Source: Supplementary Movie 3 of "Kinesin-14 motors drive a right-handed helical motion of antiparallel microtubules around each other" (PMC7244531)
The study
The authors use purified proteins, without cells, to examine in three dimensions how the Drosophila kinesin-14 motor Ncd, which can cross-link two microtubules, moves one microtubule relative to another.

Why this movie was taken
It is an example from a two-dimensional sliding motility assay on a reflective silicon wafer. Template microtubules (red, Cy5-labelled) are fixed to the surface by antibodies. Transport microtubules (cyan, rhodamine-speckled, so unevenly labelled along their length) are linked to templates by full-length GFP-Ncd at 6 nM, with ATP. The motor itself is not shown. Imaging is by fluorescence interference contrast: near the reflective surface, the recorded brightness of a speckle depends on its height, so brightness carries information about the third dimension. There is a single panel in two-colour overlay; the printed clock runs from 0 to 626 s. Scale bar 10 µm.

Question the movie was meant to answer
How, if at all, do the position and the speckle brightness of a transport microtubule on a fixed template change over time, and what does this say about its motion?

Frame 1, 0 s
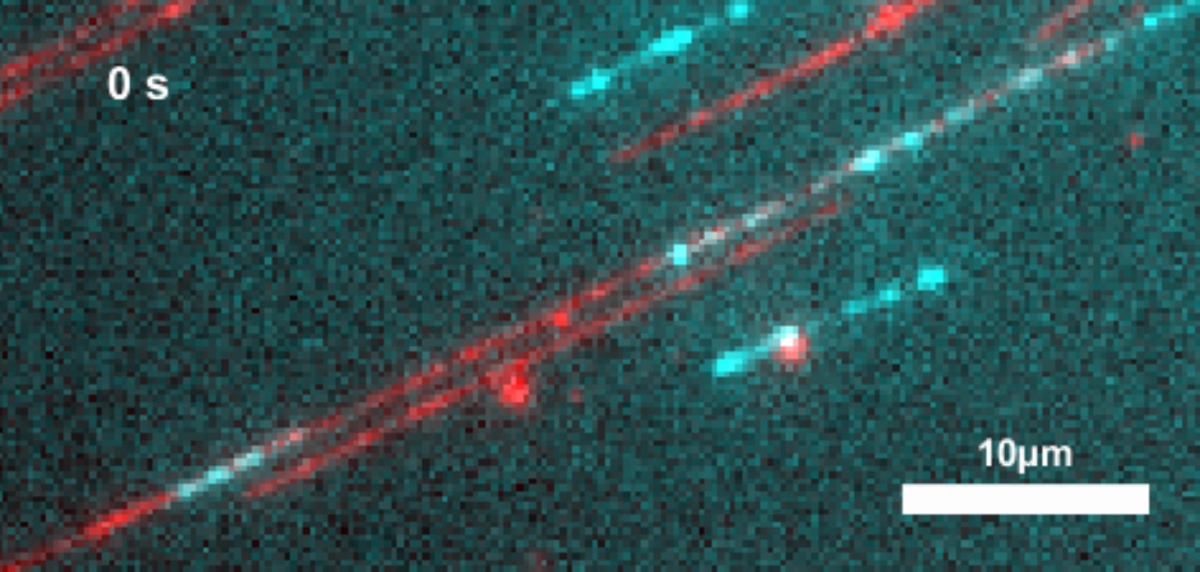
The system is a minimal two-filament sliding machine, built from purified parts. Antibodies hold template microtubules to the wafer, and full-length Ncd dimers bridge them to transport microtubules. From other work, Ncd steps with non-processive heads on one microtubule and holds a second with a diffusible tail; antiparallel pairs slide, while parallel pairs stay locked (PMC5992172). Kinesin-14 power strokes also have a twisting component (PMC4569553). The experiment asks what that sideways force does between two filaments. Pure sliding should leave a speckle's height, and so its brightness, steady. A transport microtubule rolling about its own axis should lift speckles on its opposite faces in turn. A straight one circling the template should lift them all together.

At time zero, a long template carries a long speckled transport microtubule, whose trailing 4 µm or so overhangs past the template's visible end to the edge of view. A separate one of about 5 µm lies near the template's other end. Their close alignment fits cross-linking by Ncd, which is unseen. Two other speckled microtubules lie away from any visible template, probably stuck to the surface, and can serve as stationary references. Polarity and motion cannot be read yet, and speckle brightness still mixes dye density with height.

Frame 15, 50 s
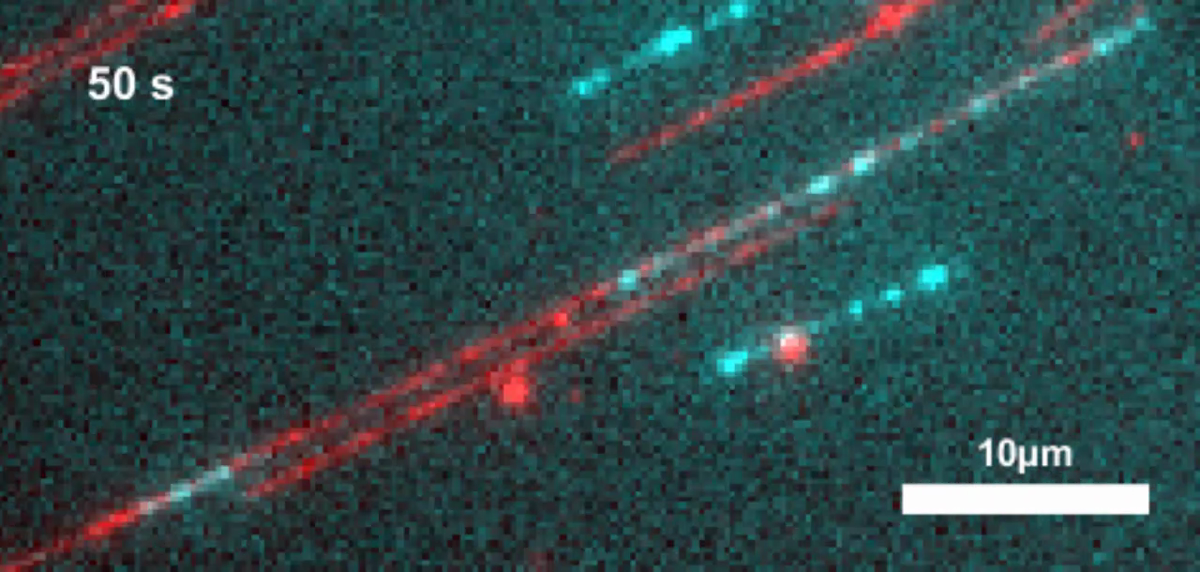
The Ncd cross-links are now doing work: both transport microtubules slide along the fixed template in the same direction, toward the end that carried the short one. The long microtubule's leading tip and inner speckles advance together by a little over 2 µm in 50 s, about 45 nm/s, so the filament moves as a rigid rod. The short one is clearly slower, advancing about 1.5 µm, or 30 nm/s, so the two are driven independently. Template features and the off-template microtubules hold their places, which rules out stage drift.

Steady, one-way travel fits teams of Ncd working on antiparallel pairs. If so, the template's minus end probably lies ahead, with the transport microtubules' plus ends leading.

Speckle brightness already changes in a patterned way. In the bright inner pair, the trailing speckle peaks near 4, 25 and 47 s, while a speckle in the middle of the rod peaks between these times, near 14 and 32–36 s. Opposite timing on one rigid rod cannot come from focus or bleaching and hints at rolling, though two cycles are few. The short microtubule's paling is weaker evidence, because some stationary speckles dim too.

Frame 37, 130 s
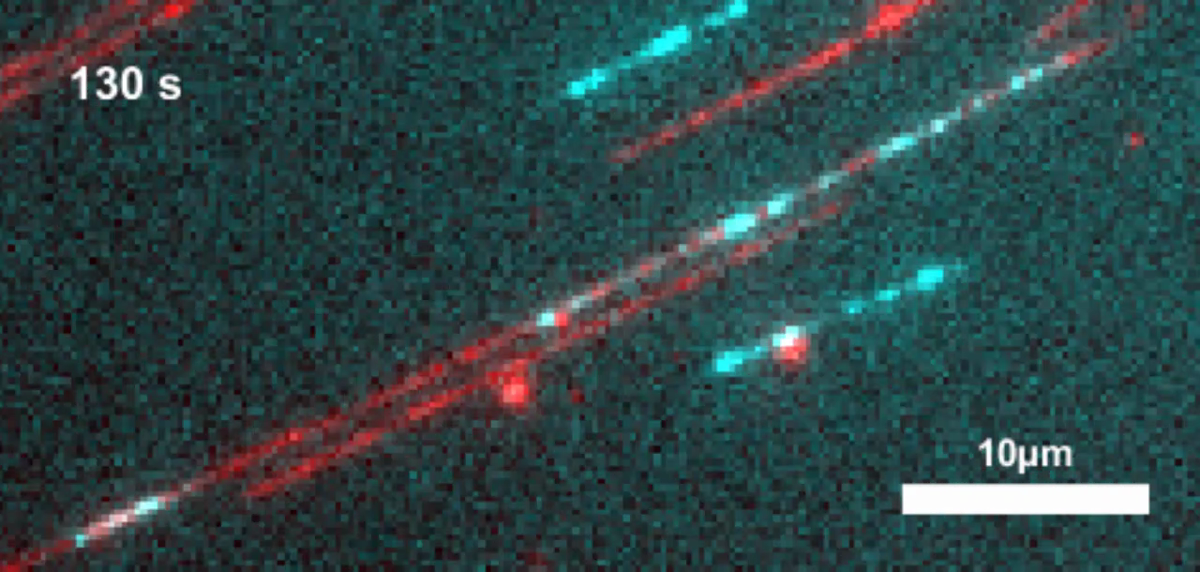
The Ncd teams keep sliding both transport microtubules without a pause or reversal. The long one's inner speckles move about 3.8 µm in 80 s, or 48 nm/s, and by about 95–100 s its overhanging trailing end has been drawn fully onto the template. Having more overlap does not visibly change its speed. The short one covers about 3.1 µm, or 39 nm/s: still slower, but faster than before. The long filament's leading tip has just reached a bright spot on the template and shows no clear stall there.

Between 65 and 68 s, sliding and stationary microtubules all brighten within one frame; that is an imaging step, probably focus, and says nothing about motion. After it, two kinds of real change remain. The inner pair's trailing speckle brightens near 86, 108 and 126 s, and the middle speckle near 94, 115 and 133 s, so the roughly 20 s alternation persists. This again fits a rod rolling as it slides, with these two speckles on different faces. The inner pair's leading speckle also brightens more slowly, outshining its partner by about 104 s, which could be a longer height change or a raised stretch of template.

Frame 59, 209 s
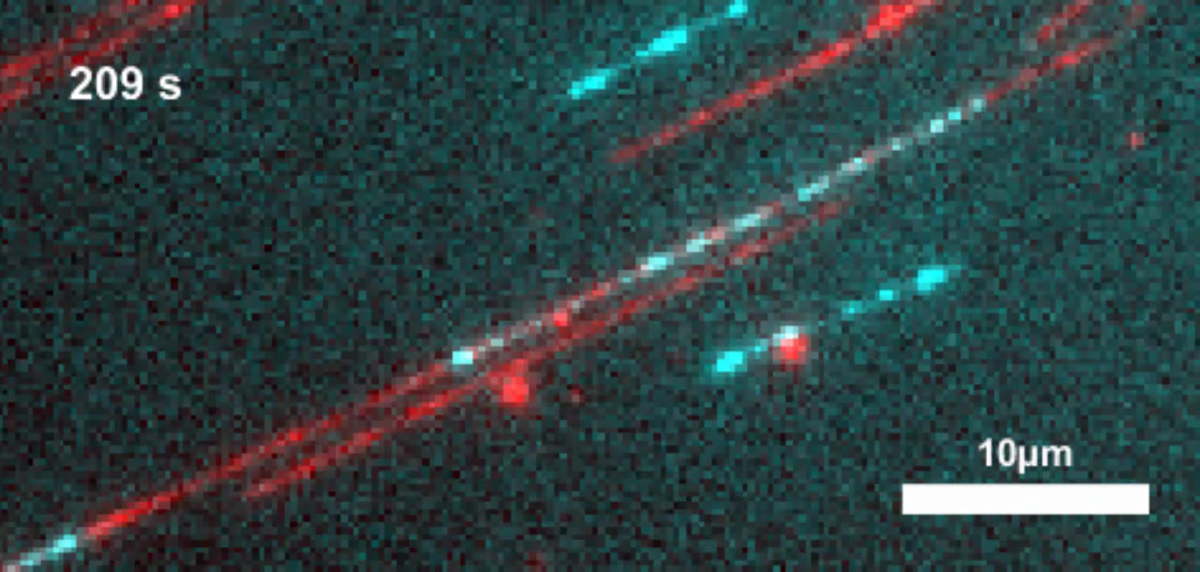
The Ncd team keeps pulling the long microtubule toward the same end of the template, its inner speckles covering about 3.7 µm in 79 s, or 47 nm/s. The short one has now sped up to a similar pace, and its leading end passes out of view. The long filament's tip crosses the bright spot on the template without pausing, so whatever sits there does not block the cross-linking motors.

The height signal now separates into two parts. The fast part is regular: the inner pair's trailing speckle peaks near 140, 158, 176 and 194 s, the middle speckle near 151, 165, 187 and 205 s. With about 18 s per cycle at this speed, the rod probably rolls once per 0.8–0.9 µm, driven by off-axis Ncd steps. The slow part is tied to place. The trailing speckle stays bright from about 140 to 180 s, while crossing the same template stretch where its leading partner shone earlier, and the next speckle back brightens there afterwards. That stretch of template probably stands higher off the wafer. The stationary microtubules stay nearly constant. Brightness alone cannot show handedness.

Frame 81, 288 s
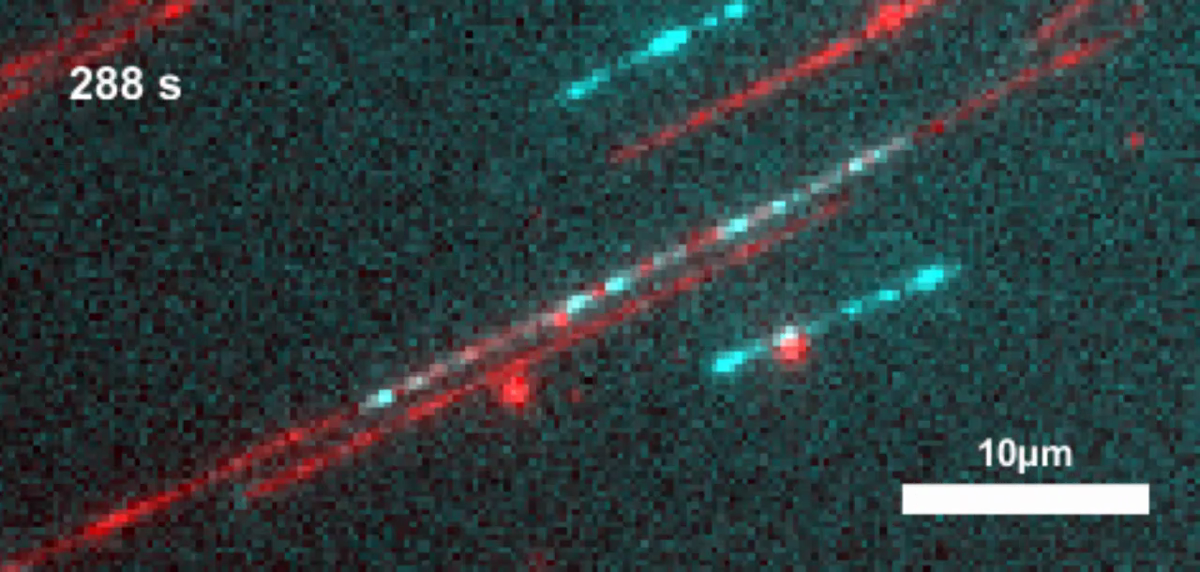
The Ncd team is still driving the long microtubule toward the template's probable minus end. Its tip and inner speckles advance about 3.7 µm in 79 s, roughly 46 nm/s, and its length stays near 24 µm. The short one keeps gaining speed, its trailing end moving at about 60 nm/s, and slides out of view by about 274 s. The tip continues alongside a neighbouring template, but that lies about 1 µm to the side, far beyond the reach of a motor some tens of nanometres long, so staying on the original track needs no special explanation.

Speckles along the rod keep alternating. The inner pair's trailing speckle peaks near 212, 230, 252, 266 and 284 s, and the middle speckle near 223, 237, 259, 273 and 291 s, so one is bright when the other is dim. The cycle stays near 18 s, or about 0.83 µm of travel, while the stationary microtubules show no such rhythm. Bleaching or focus would not give opposite timing. The same speckles keep the same offset as they move along the template, so the rhythm belongs to the rod, as expected if it rolls about its own axis. Handedness is still unreadable.

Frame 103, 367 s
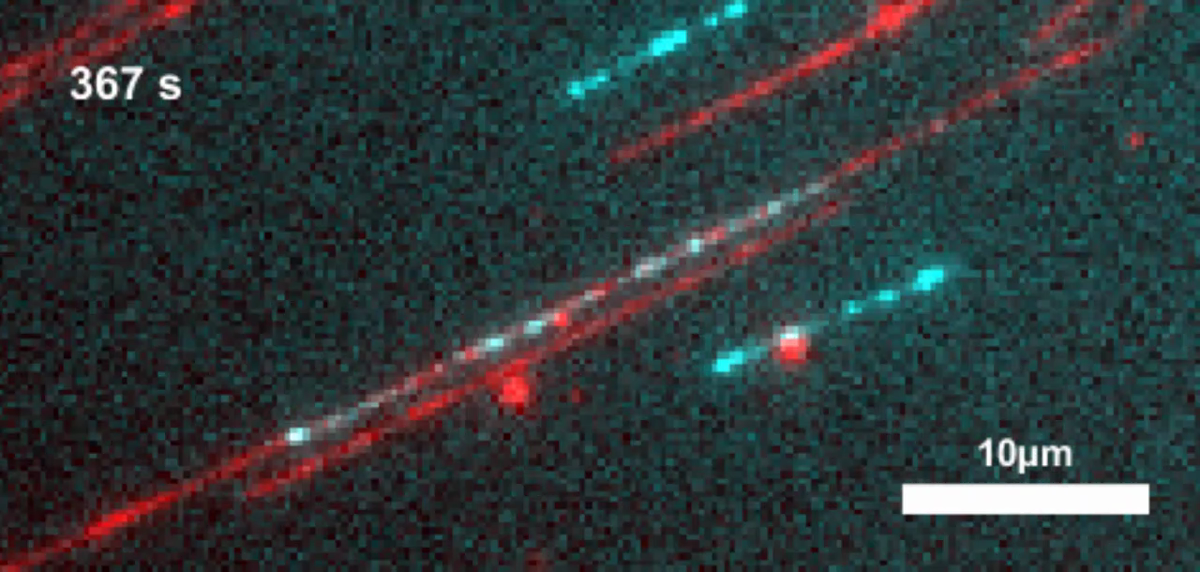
The Ncd cross-links keep driving the long microtubule at an almost unchanged pace: its tip and inner speckles advance about 3.8 µm in 79 s, or 48 nm/s, and the filament still behaves as a rigid rod. Around 310–320 s its tip crosses a dim break in the template, which may be a poorly labelled stretch or the join of two templates lying end to end. It does not slow, so motors engaged along the rest of the rod probably carry the tip over.

The height rhythm continues. The inner pair's trailing speckle peaks near 302, 320, 335 and 353 s, and the leading speckle of the middle pair near 309, 327, 345 and 363 s, a cycle of about 17 s. Within the middle pair the two speckles exchange the lead repeatedly, the trailing one winning only briefly, as at 349–353 s, before the leading one recovers by 363 s. The stationary microtubules barely change. Fixed timing differences between speckles on one rigid filament fit speckles on different faces of a rolling microtubule; if a straight rod only circled the template, they would brighten together.

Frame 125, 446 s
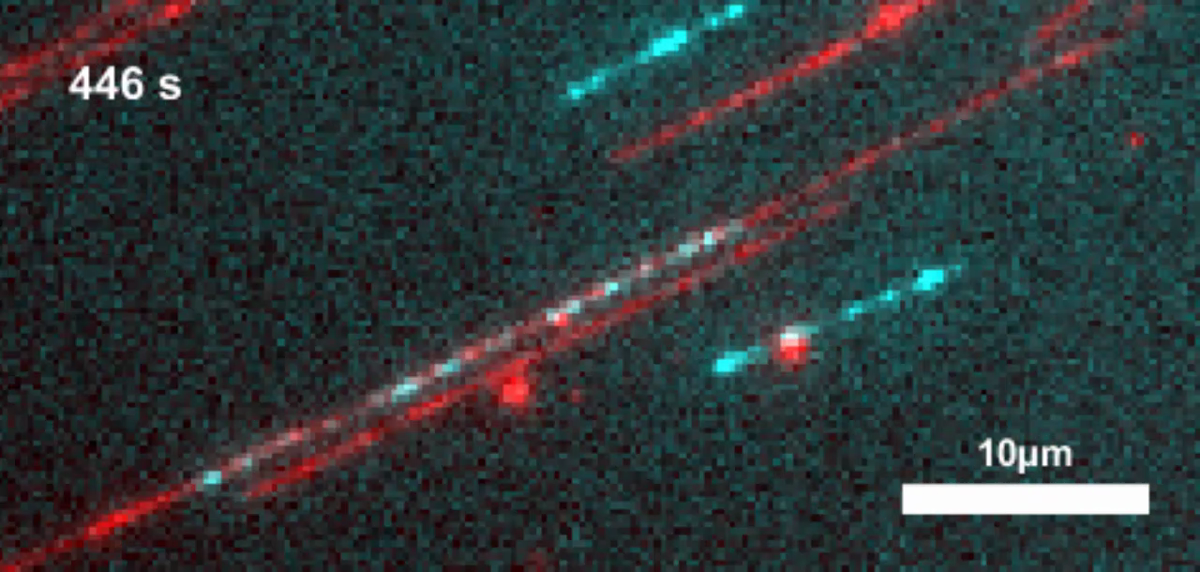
The Ncd cross-links keep the long microtubule sliding in the same direction without a pause. Its leading tip and inner speckles advance about 3.8–3.9 µm in 79 s, or 49–50 nm/s, so the motor team shows no sign of running down. The tip passes the end of the neighbouring template with no change in pace, as expected if that template, more than a micrometre away, was never linked to it.

The rod also keeps rolling, as far as height can tell. The inner pair's trailing speckle brightens near 371, 389, 403, 421 and 439 s, and the middle speckle mostly in between, near 378, 396 and 410 s and again at 432–443 s. The cycle is now about 16–17 s, so with the slightly faster sliding each turn still takes about 0.8 µm of travel. A rhythm set by distance rather than by the clock is what coupling between forward and sideways Ncd steps would give. The stationary microtubules barely change. One bright phase per turn is assumed here, and the last cycle is less regular.

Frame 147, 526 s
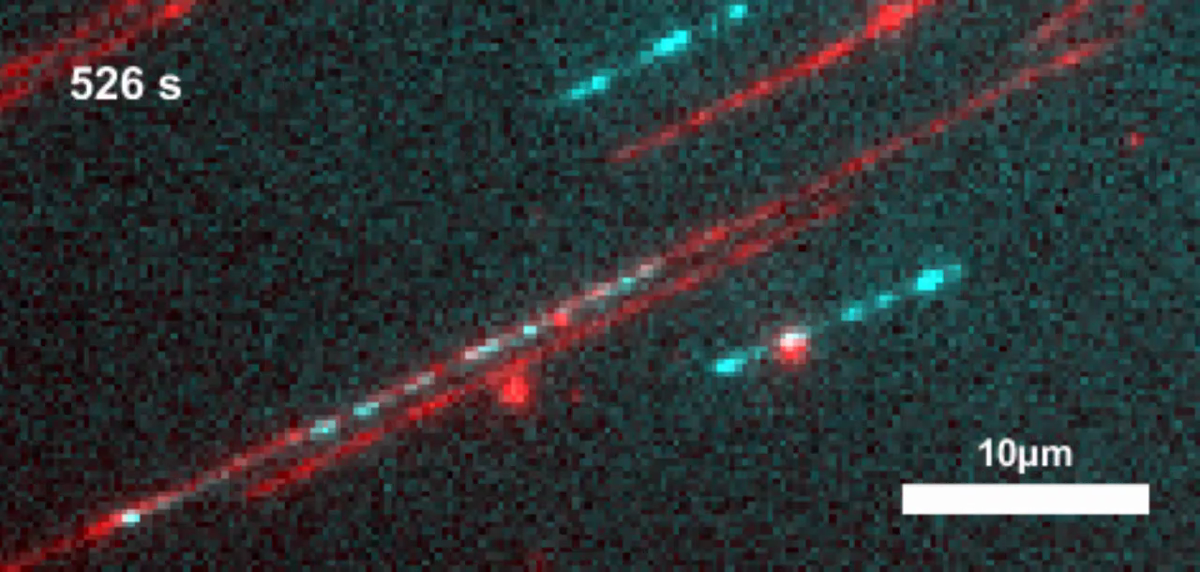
The Ncd team keeps the long microtubule sliding at its usual pace: its leading tip and inner speckles advance about 3.7–3.8 µm in 80 s, roughly 47 nm/s. The slightly higher speed in the last interval was therefore probably measurement scatter rather than acceleration. The tip now enters a brighter stretch of template without slowing.

Speckle height keeps cycling about five times in this interval. The inner pair's trailing speckle peaks near 453, 471, 486, 504 and 522 s and dims between, as at 461, 493 and 511 s. The middle speckle is bright near 461, 478, 493 and 529 s, again mostly opposite. The cycle is about 16 s, or just under 0.8 µm of travel, and the off-template microtubules show no matching rhythm. The constant partnership between these speckles, bright in turn wherever they are on the template, strengthens the case that the microtubule rolls about its own axis while it slides, probably through off-axis Ncd steps. Frame-to-frame noise is comparable to a single cycle, so the evidence lies in the repetition.

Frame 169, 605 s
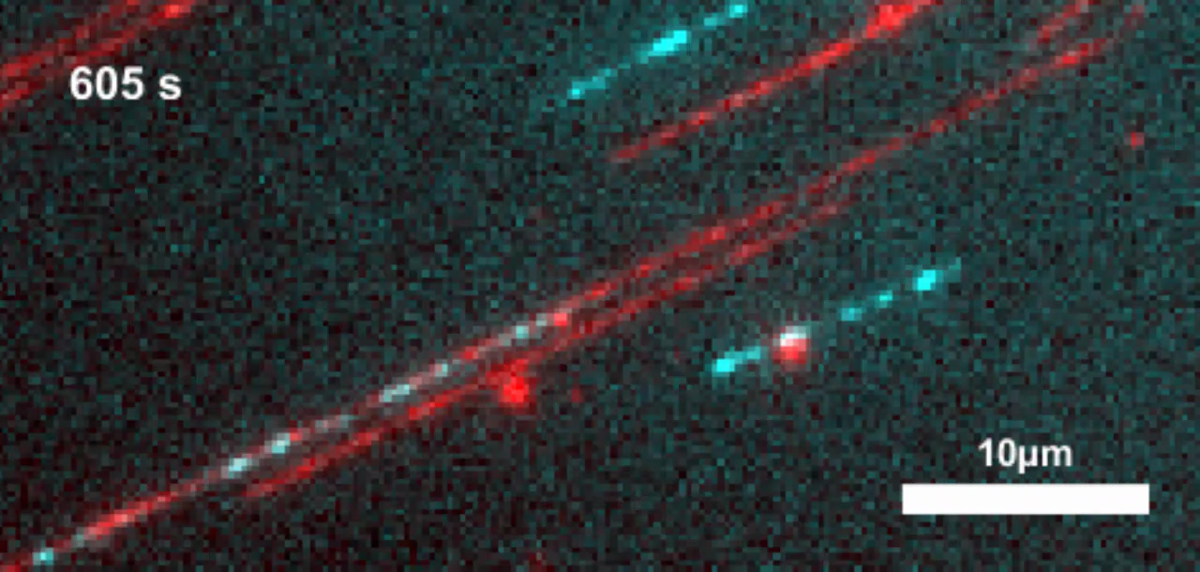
The Ncd team keeps the long microtubule sliding toward the template's probable minus end without slowing. The leading tip and the inner and middle speckles all advance about 3.7–3.9 µm in 79 s, or 47–50 nm/s. The tip leaves the brighter template stretch and nears the edge of view, still on its original track.

Different speckles again rise and fall in turn. The inner pair's trailing speckle is bright near 540, 554, 568, 586 and 597 s, and dims between, most clearly at 561 and 576 s. The middle speckle does the reverse, bright near 529, 561, 576 and 594 s and dim near 554 and 568 s. The off-template microtubules change little, which argues against focus or bleaching.

The cycle is about 16 s, or roughly 0.8 µm of sliding. So regular a recurrence favours steady rolling over random rocking, and means that Ncd adds a small sideways displacement to each stretch of forward travel. Handedness stays unreadable, and brightness does not show whether the rod also shifts around the template.

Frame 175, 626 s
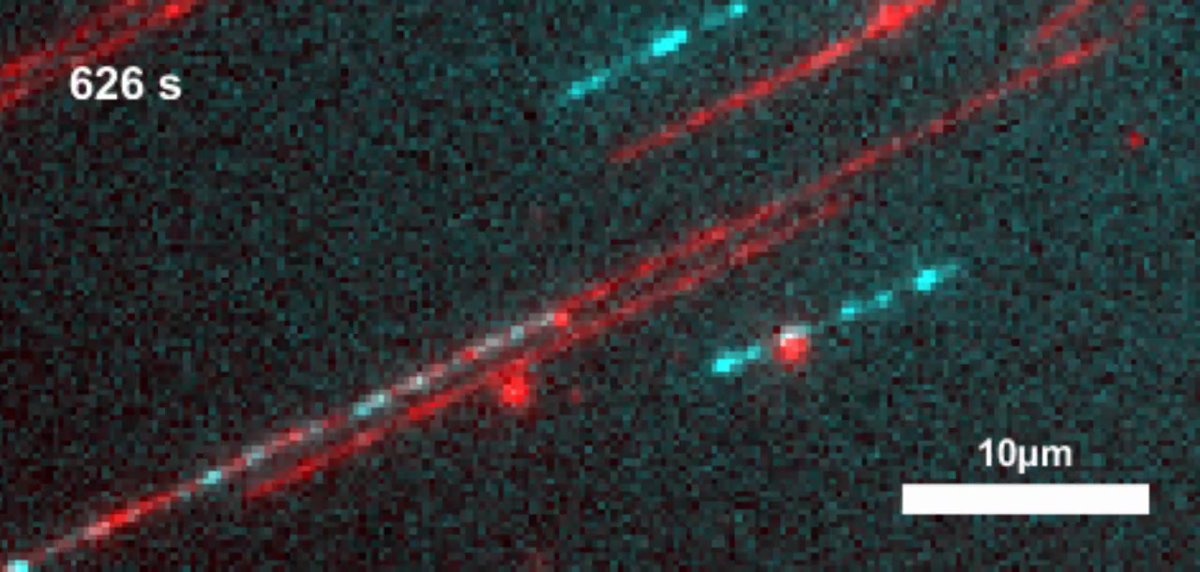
The Ncd team is still sliding the long microtubule when the movie ends. Its leading tip and its inner and middle speckles advance another 1.0–1.2 µm in 21 s, consistent with the earlier pace given the error over so short a run. The tip reaches the edge of view without leaving its template. In all, the filament has travelled about 30 µm in 626 s, more than its own length, so non-processive heads must have let go of the template and rebound many times along the way.

One more alternation fits into this stretch: the middle speckle is bright near 608 s, the inner pair near 615 s, and by 626 s the inner pair is pale while the middle speckle has recovered. The off-template microtubules hold nearly steady.

Across the movie, steady one-way sliding comes with a brightness cycle roughly every 0.8 µm, whose timing differs between speckles but stays fixed for each. This best fits a microtubule rolling about its own axis, probably from off-axis Ncd steps. Whether it also moves around the template, and with what handedness, remains unresolved.

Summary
Full-length Ncd, unseen here, cross-links speckled transport microtubules to an antibody-fixed template. In other work its heads step toward the minus end on one microtubule while its tail holds another, so teams slide antiparallel pairs. At 0 s, a long and a short (about 5 µm) transport microtubule lie on one template, the long one overhanging its end by about 4 µm. Both slide in the same direction, probably toward the template's minus end with their own plus ends leading. The short one starts at about 30 nm/s, speeds up to about 47 nm/s by 209 s and leaves view by about 274 s. The long one, about 24 µm, continues to 626 s without a visible pause or reversal, covering about 30 µm at roughly 48 nm/s. Its speckles keep their spacing, so it moves as a rigid rod. Travel beyond its own length means that Ncd heads repeatedly let go and rebound. Meanwhile its speckles brighten and fade every 16–18 s for most of the movie (nearer 20 s at first), each with its own fixed timing, while surface-stuck microtubules show no such rhythm. The filament therefore probably rolls about its own axis as it slides.

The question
The transport microtubule moves steadily along its template, shown clearly by its leading tip at 0, 130, 367, 526 and 626 s. Its speckle brightness cycles about once per 0.8 µm of travel: for example, the trailing inner speckle peaks near 212, 230, 252, 266 and 284 s, while a middle speckle peaks near 223, 237, 259, 273 and 291 s. Speckles that alternate with a constant offset along a rigid rod best fit opposite faces of a rolling microtubule, so sliding is combined with axial rotation, probably from off-axis Ncd steps. A straight rod only circling the template would lift all speckles together. Movement around the template is not excluded, but the wafer may block its lower side. In the study's companion movies, a transport microtubule on a suspended template swings about 50 nm to either side roughly every 1.3 µm, whereas one on a glass-fixed template stays on one side. The movie answers the position part clearly and the height part well, assuming one bright phase per turn; handedness cannot be read. The brightening of everything at 65–68 s is an imaging step.

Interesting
First, the short microtubule began slower than the long one and then sped up, while the long one held its pace. Earlier work found Ncd sliding speed independent of length and motor number (PMC5992172), so a local cause, such as drag on that stretch of template or a surface contact, is a guess. Confidence in the speeding up is high, in its cause low; imaging the GFP-Ncd along the overlap would test it.

Second, the long microtubule's tip passed a bright template spot (around 130–209 s) and a dim break (around 310–320 s) without visible slowing. Many motors along the rod could carry its tip over such places, and sideways freedom could help it round obstacles. The passage is clear, but that benefit is a guess; placing known roadblocks on templates while tracking height would test it.

Third, a slower brightening was tied to the template: successive speckles brightened as each crossed the same stretch, most strongly before about 230 s. The template probably stands higher off the wafer there. Confidence is moderate; mapping the template's own height would test it, and shows why rolling should be read from the fast, speckle-fixed rhythm.

